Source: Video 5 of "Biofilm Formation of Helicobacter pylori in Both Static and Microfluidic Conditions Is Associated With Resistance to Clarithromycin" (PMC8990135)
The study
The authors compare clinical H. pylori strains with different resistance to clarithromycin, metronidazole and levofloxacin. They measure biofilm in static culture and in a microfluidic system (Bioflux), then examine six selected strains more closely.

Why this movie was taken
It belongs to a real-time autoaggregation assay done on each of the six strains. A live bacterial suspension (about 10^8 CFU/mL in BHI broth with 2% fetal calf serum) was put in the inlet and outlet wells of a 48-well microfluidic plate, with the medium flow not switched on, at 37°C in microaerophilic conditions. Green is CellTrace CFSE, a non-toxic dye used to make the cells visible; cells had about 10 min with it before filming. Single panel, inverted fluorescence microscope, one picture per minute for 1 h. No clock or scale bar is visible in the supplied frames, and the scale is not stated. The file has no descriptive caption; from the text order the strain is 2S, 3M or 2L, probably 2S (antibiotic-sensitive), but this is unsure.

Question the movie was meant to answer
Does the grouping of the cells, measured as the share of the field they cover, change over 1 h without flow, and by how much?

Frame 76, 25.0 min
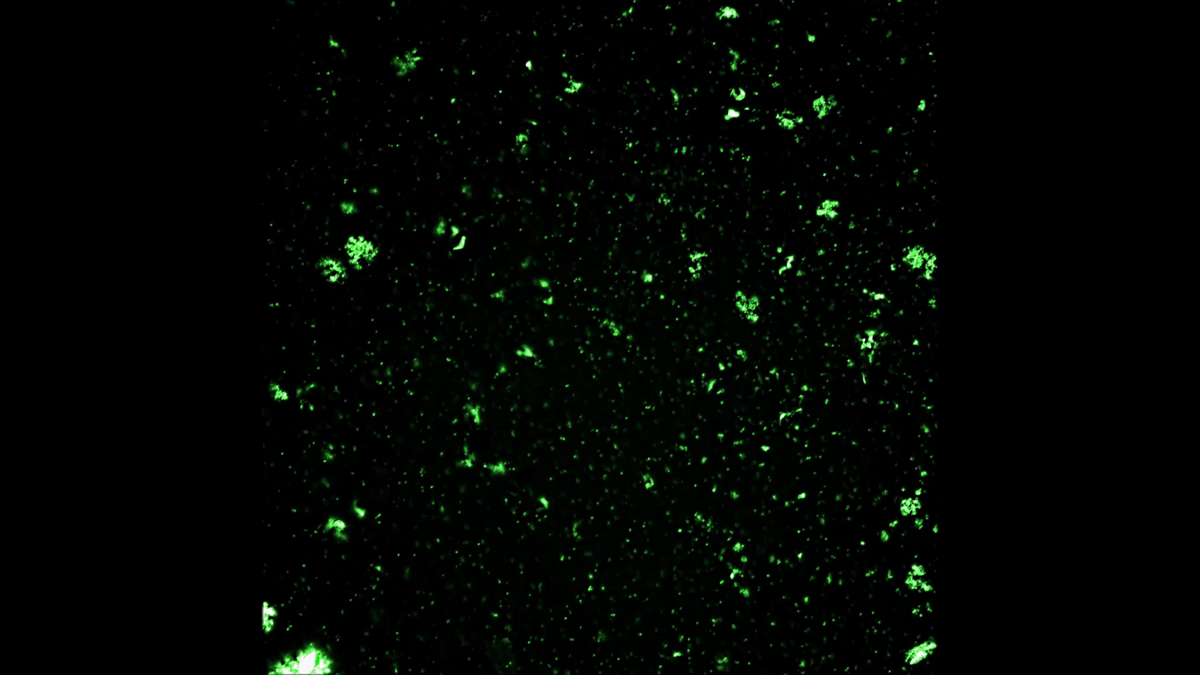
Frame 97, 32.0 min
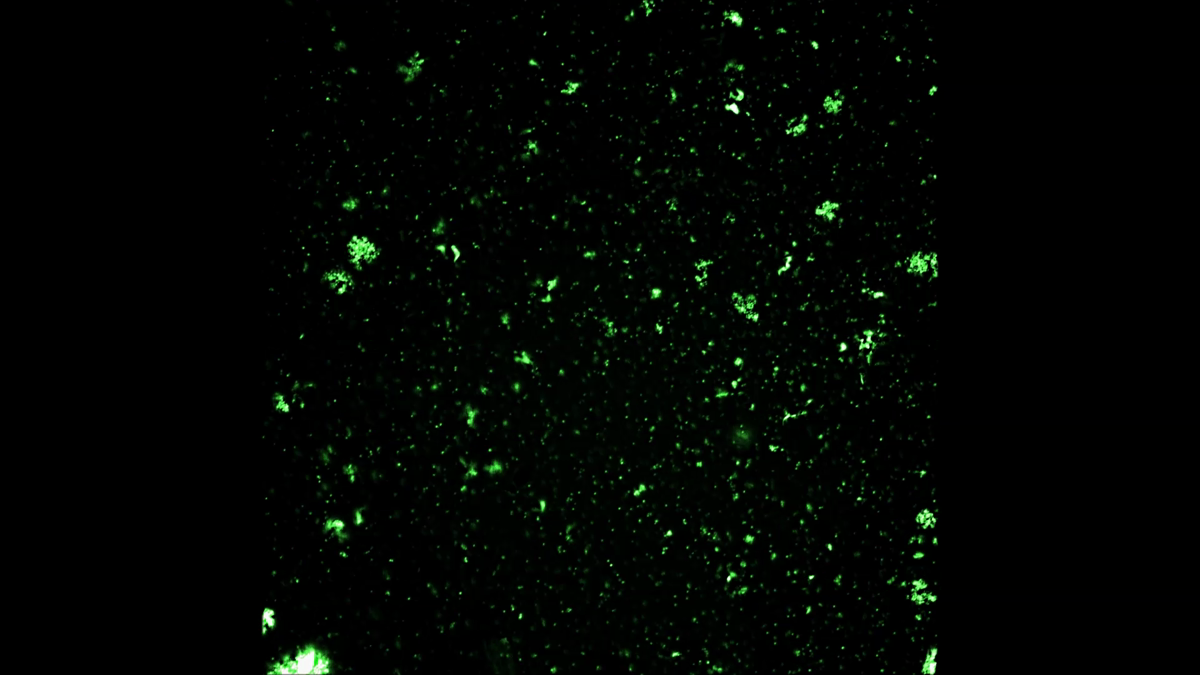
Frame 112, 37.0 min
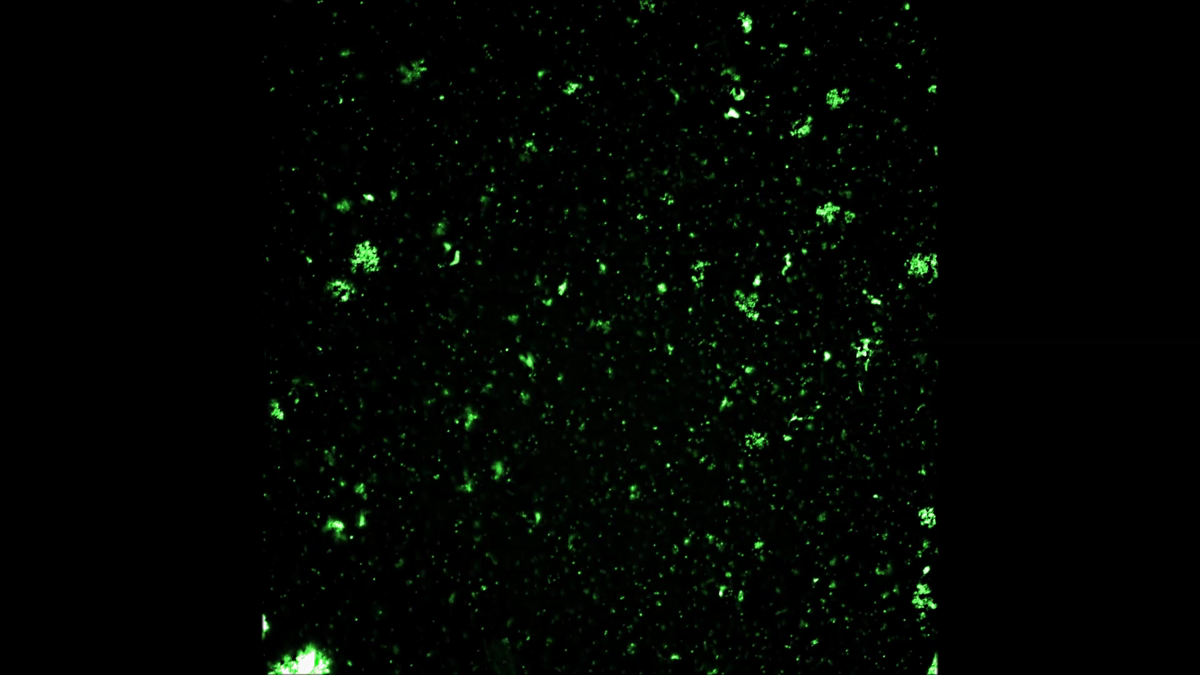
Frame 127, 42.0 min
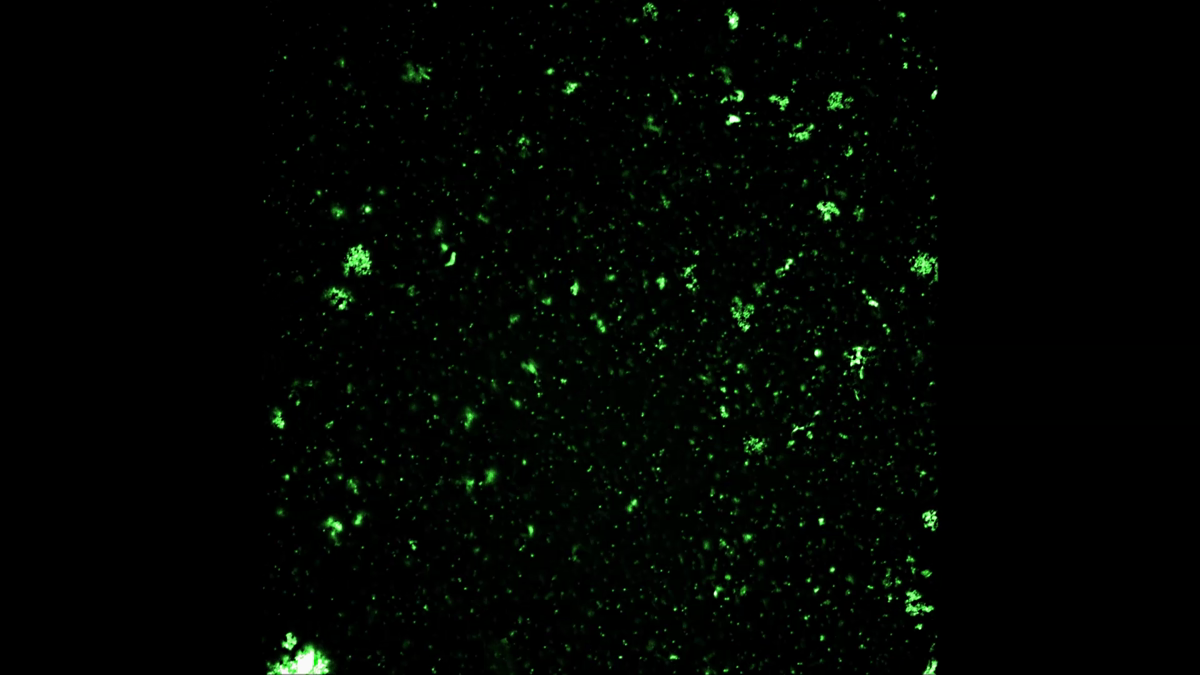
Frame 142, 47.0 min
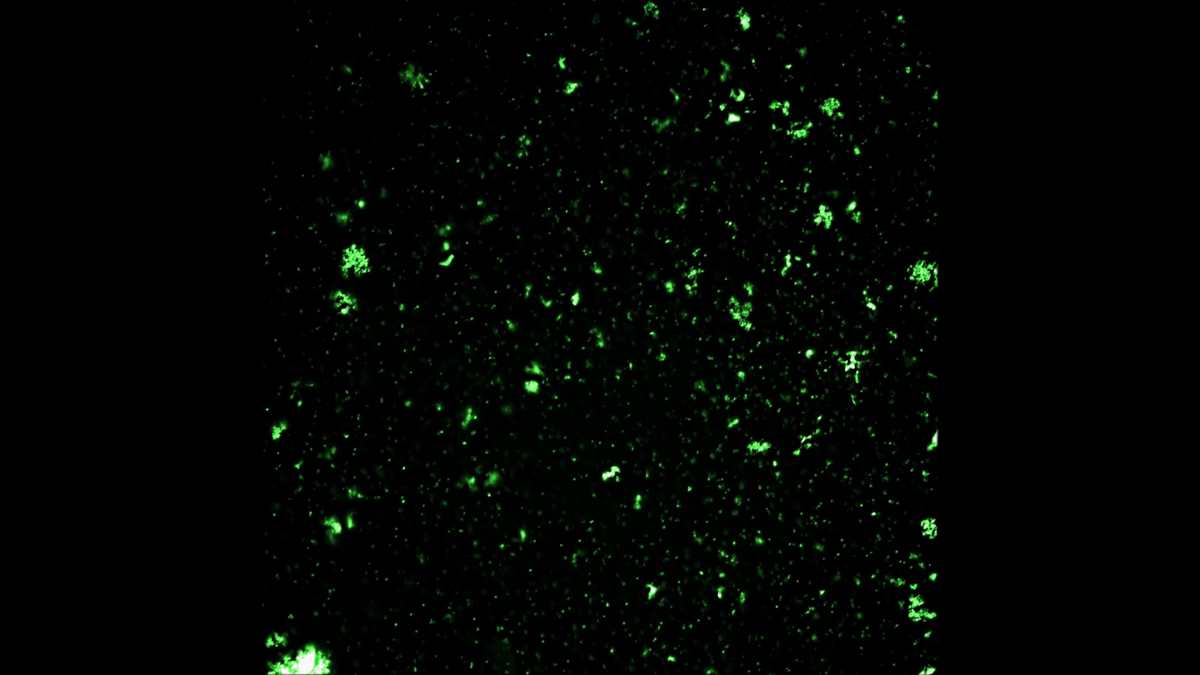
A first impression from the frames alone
A pair of aggregates that may join after all: repeated approach, then about 18 min of sustained and tightening proximity. The notes follow this pair only to 42 min and the summary says no lasting joining was shown. In the close-ups their centre spacing falls sharply from 22 to 29 min, opens partly at 36-37 min, then falls again. From about 42 min to the end they stay close and creep closer. By eye, the final spacing is about a quarter of that at 17 min and roughly 60% of that at 42 min, and the outlines nearly touch at 58-60 min. They keep together while the local current changes direction, and the line joining them tilts. This is the best candidate in the movie for slow adhesion between aggregates, in which brief contacts fail before one holds (inference). Two clumps settling into the same stagnant spot, or overlapping at different heights, would look similar.

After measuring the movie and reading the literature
Two bacterial clumps approach; sticking is not shown
In one movie, one pair of loose clumps of stomach bacteria drifted together, parted a little, then stayed side by side with a small gap for about 15 minutes until their outlines met in the last two pictures, but they moved and turned separately, so it is not shown that they stick.

Adhesion is not shown. The test the first reader named for refuting it came out against joining, and a flow pulse or z-stack cannot be had from this file.

What is seen is one pair in one movie. Two loose, branched clumps of H. pylori close from 97 px at 4 min to 22 px at 29 min, open to 36 px at 36 min, and return to 22 px at 42 min. They stay 19-24 px apart until 57 min; their outlines meet at a low threshold at 59-60 min, while a 2-4 px gap remains at a higher one. Spacing is flat until about 53 min, so 'creeping closer' fits only the last minutes.

The approach is ordinary drift: the right clump moved left, the left one right and down, and a third clump stalled nearby.

For 42-57 min their steps are no more correlated than those of unrelated neighbours (0.21, permutation P=0.16; median 0.11). The left clump follows the third clump, 66 px away, slightly better (0.30). The right clump turns and the left does not follow. The same measurement finds 8 of 29 close pairs in this movie with correlation above 0.7, so it can detect joined bodies.

A loose hinge is not excluded. The pair moves 1.46 px per minute along the joining line and 3.60 across it, against a ratio near 1 for unrelated pairs (P 0.0007-0.018 by different nulls). Spacing SD is 1.37 px, between co-moving and unrelated pairs; its P is 0.05-0.06 against all unrelated pairs and 0.004-0.006 after matching mobility.

Against this, the pair was picked because it stayed close. Among matched tracks that stay close by chance, the ratio has P=0.03. It is the extreme 1 of 18 approached pairs in Videos 5-7, which turns 0.005 into about 0.09, and 0 of 14 in Videos 6-7 reach 0.05. SD rises to 2.42 over 42-60 min. Other close pairs show the same combined pattern (3 of 20 to 14 of 83 in different movies), some being parts of one clump. Fluid damping near contact or overlap in height could look the same.

The paper measures coverage only. Joining of distinct H. pylori cells is known (PMC13393416). What is new is a record of one encounter; its cause is untested.

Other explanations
Weak hinge-like coupling (thin arms or matrix): about 35%, evidence above. No link is visible before 59 min and no mechanism was tested.
Chance proximity in a slow region: main part of the 50%. For: ordinary step correlation; 6% of transplanted unrelated tracks stay in the same range. Against: spacing steadier than for equally mobile unrelated pairs.
Fluid damping or crowding near contact: inside the same 50%. For: close non-co-moving pairs have median ratio 1.16-1.45 in five of six movies (0.67, n=6, in Video 9) against about 1.0 for far pairs. The combined pattern (ratio at least 2.4, SD at most 1.4) occurs in 3 of 20, 9 of 21, 2 of 21, 3 of 120, 0 of 6 and 14 of 83 close pairs in Videos 5-10, so it is not unique to this pair; that set includes parts of single rotating clumps and does not require an approach.
Overlap at different heights: about 10%. No z-stack; would also explain the outlines meeting at 59-60 min.
Firm, rigid joining before 58 min: about 3%; contradicted by gap and independent turning. Joining at 59-60 min: only two pictures, untestable.
Repeated frames or stage shift: threefold repeats are harmless; common step is about 1.5 px or less.

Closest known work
Nearest opened: PMC13393416 (passages). H. pylori aggregates can form by union of distinct cells (GFP/RFP mixture) and need AlpA/AlpB. Same: separate units joining. Differs: end-point images of shaken cultures, no tracking of two clumps. What is left as new is only the minute-by-minute record of one encounter, without proof of joining.
PMC11513322 (passages): same group, 1-h time-lapse autoaggregation; coverage, not pairs.
PMC9966259 (passages): B. subtilis loose groups on an eDNA network reaching several cell sizes; other species, spatial correlation of cells.
PMC5491521 (passages): confined motion of bacteria held to a surface by reversible tethers; nanometre scale, cell to surface.
PMC6605025 (passages): review; most settling assays measure settling of existing aggregates.
PMC8132470, PMC4565587 (not opened; listed): pili-driven clustering in Neisseria.

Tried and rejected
Step correlation as the only bonding test: not sufficient, because of one steady close pair with correlation near 0. Rigid joining before 58 min: rejected. Small P values against all unrelated pairs: weakened by conditioning on staying close and by counting 18 approached pairs. A second Video 5 pair (P=0.033) is not counted as a repeat: it shares a crowded group in which another pair gives P=0.83. A Video 6 candidate near (307,307) did not beat matched chance (P 0.063 and 0.214). Image-axis jitter as cause of the radial/tangential difference: unlikely, unrotated null P 0.0034. A check returned no output and was rerun on Videos 5-7 only.

